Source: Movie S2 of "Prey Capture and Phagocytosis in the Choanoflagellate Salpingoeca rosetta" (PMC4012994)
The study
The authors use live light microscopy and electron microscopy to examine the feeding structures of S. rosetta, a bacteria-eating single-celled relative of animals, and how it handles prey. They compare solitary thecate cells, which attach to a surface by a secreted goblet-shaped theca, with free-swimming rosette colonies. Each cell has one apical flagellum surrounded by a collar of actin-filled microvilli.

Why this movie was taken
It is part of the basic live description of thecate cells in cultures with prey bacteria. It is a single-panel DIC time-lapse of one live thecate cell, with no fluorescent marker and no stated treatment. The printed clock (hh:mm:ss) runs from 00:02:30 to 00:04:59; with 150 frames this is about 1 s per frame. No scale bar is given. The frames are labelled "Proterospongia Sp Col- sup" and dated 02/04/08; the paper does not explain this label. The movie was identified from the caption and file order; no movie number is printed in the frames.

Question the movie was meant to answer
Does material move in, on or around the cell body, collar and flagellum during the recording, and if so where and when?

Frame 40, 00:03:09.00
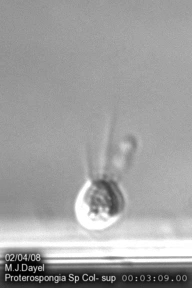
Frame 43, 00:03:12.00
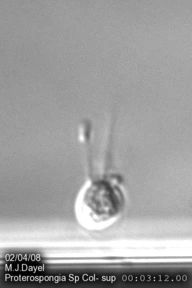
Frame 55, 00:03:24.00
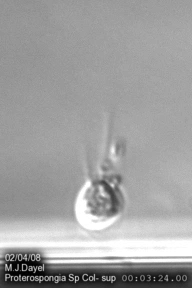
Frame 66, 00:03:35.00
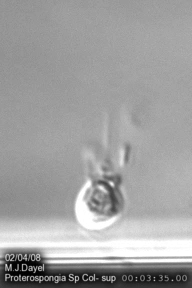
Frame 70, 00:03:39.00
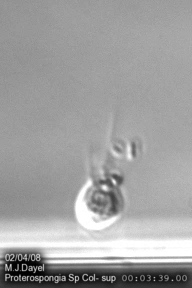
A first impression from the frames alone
The shoulder hook may be one 90 s prey-handling event: capture, partial release, then possible uptake of the remainder. Seen: a two-lobed particle beside the collar extends toward the shoulder at 3:09-3:10 and is gone at 3:11. In that same frame a dark hook appears on the shoulder. The hook thickens and becomes lobed (3:38-3:56). Its upper part rounds up and leaves (3:56-4:00), while a smaller, bright-centred lobe stays. That lobe disappears between 4:39 and 4:40, when a bright crescent stands out just inside the apical dark band (clear at 4:41). Established: choanoflagellates engulf prey at or near the collar base with membrane extensions. Inference: the separate events could be one attempt, in which the particle lands, is partly wrapped, part is lost and the rest is taken in. The notes treat the hook mainly as idle membrane. Against uptake, a similar bright subapical crescent appears at 3:35 while the hook is still present, and a slight turn of the cell could hide the hook at 4:40.

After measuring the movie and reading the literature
Supposed prey loss is waste leaving the cell
The blob that leaves this single-celled filter feeder at about 4:00 was inside the cell tip before it came out, so it is expelled waste (as the paper's caption says) and not a piece of captured prey; the hook on the shoulder may be a separate meal, but no movie frame shows a bacterium inside it.

A choanoflagellate traps bacteria on its collar, swallows them near the collar base and later throws out remains. The first reader proposed that a shoulder hook in this movie was one meal: captured, partly lost, the rest eaten. I have one cell, one hook and one release to judge this on, without any label for prey or vacuoles. The described shapes are mostly real, but the middle step is misread.

The start is as described. A two-lobed particle lies beside the collar at frames 40-41; in frame 42 it is gone and a hook stands on the shoulder. The hook window changes by 44.5 against a usual 2.8. The opposite collar base also moves slightly (5.9, earlier maximum 5.3), so a small cell movement accompanied the change but does not explain it alone. At one frame per second nobody can prove the particle became the hook, and a rod appears across the collar in the same frame.

The middle is an expulsion. Bright material sits under the apical surface, brightens at frames 66-70 and crosses the dark apical band at 71-74. Inside brightness falls from 252 to 156 over frames 70-74 as outside brightness rises from 206 to 255. Such an outside signal occurs once in the 150 frames. The blob rests against the hook, making it look thick and lobed, and leaves at 89-92. The hook was there beforehand and a lobe remained afterwards. I first believed the material could be followed from the cell base; a finer test shows a basal and a subapical spot together at frames 43-46, so that route is not shown here.

The end is open. The lobe sinks gradually from frame 117 to 131. The bright crescent beneath it is clear in two frames and could not be followed inward. In Movie S1 about ten prey lobes at the collar base shrink away over roughly 80-120 s, so the hook's lifetime of about 88 s suits uptake. A retracting collar skirt, seen in Fig 2 and Fig S1, is still possible.

The paper settles the main point: its caption for this movie says it shows egestion from the food vacuole, out between collar and flagellum. The hook is not mentioned. Whether prey contact prompts egestion is untested: one coincidence here, about zero of ten in Movie S1. So capture and uptake stay possible, partial release of the prey is not supported, and the chief event is already in print.

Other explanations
A. Single event as first read (part of the prey lost, remainder eaten): about 6%. For: particle and hook coincide in place within 1 s. Against: the departing body was subapical first, and the hook was already outside.
B. Hook is a phagocytic cup holding the frame-41 bacterium, independent of egestion: about 55%. For: contact one frame earlier; its lifetime of about 88 s lies within the range of about 80-120 s of some 10 prey lobes in Movie S1; Fig 1 shows about 2 min at the base; lobe sinks gradually. Against: no bacterium resolved in it; crescent not traced inward; the paper's mean for the engulfing mass is 20 s (n = 8), a narrower step; a rod appears at the left of the collar in frame 42, so the particle could have escaped in the 1 s gap.
C. Collar skirt or idle membrane: about 30%. For: site and shape match Fig 2 and Fig S1; slow rise and fall at frames 106-130. Against: appears within one frame.
D. Rotation or focus shift alone: about 10% for the hook. For: small whole-cell changes at frames 42-43 and clear ones at 81 and 88 (opposite collar base 14.2 and 11.2). Against: at frame 42 the hook window changes about 7 times more than the opposite base; lobe sinks over many frames.
E. Blob at frame 74 is an external bacterium that landed: about 5%. For: weak patch above the site at frame 72. Against: both clear rods are still free at frame 74 about 30 px away; inside signal falls as outside signal rises.

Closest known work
Nearest: PMC4012994 (opened), same movie. Same: the departing material is stated to be egested. Left over: only the description of a shoulder hook that overlaps the egestion, n = 1.
PMC6481868 (passages opened): EM, basal food vacuoles and apical secretory vesicles; no live egestion in the passages returned.
PMC6803389 (passages opened): food vacuoles mostly in the basal half; no egestion passage returned.
PMC11934334 (passages opened): thecate cells take up labelled ferric colloid into acidic vacuoles, the type of test that would settle the hook's content.
PMC6787020 (passages opened): Diaphanoeca grandis kinetics; no egestion sequence in the passages returned.
Six searches returned no paper on prey contact timed against egestion in choanoflagellates. References 19 and 20 were not read.

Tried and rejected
Base-to-apex track of the expelled material: tried, came out against, withdrawn (basal and subapical spots coexist at frames 43-46; basal spot flickers on to off 5 times in frames 1-42). 'About 90 s is too long for uptake': withdrawn after reading all sampled Movie S1 frames. Drift or duplicate frames: rejected, drift 1 px or less. Whole-image jump as sole cause of the hook: rejected, though a small cell movement remains possible. External bacterium as source of the blob: unlikely. Tracing the frame-131 crescent inward: failed. Fate of the frame-41 particle: not resolvable at 1 s. Positive control: shoulder measurement in Movie S1 finds known prey that is held and then gone, bright pixels 86 at frame 293, 205 at 297, 5 at 307.

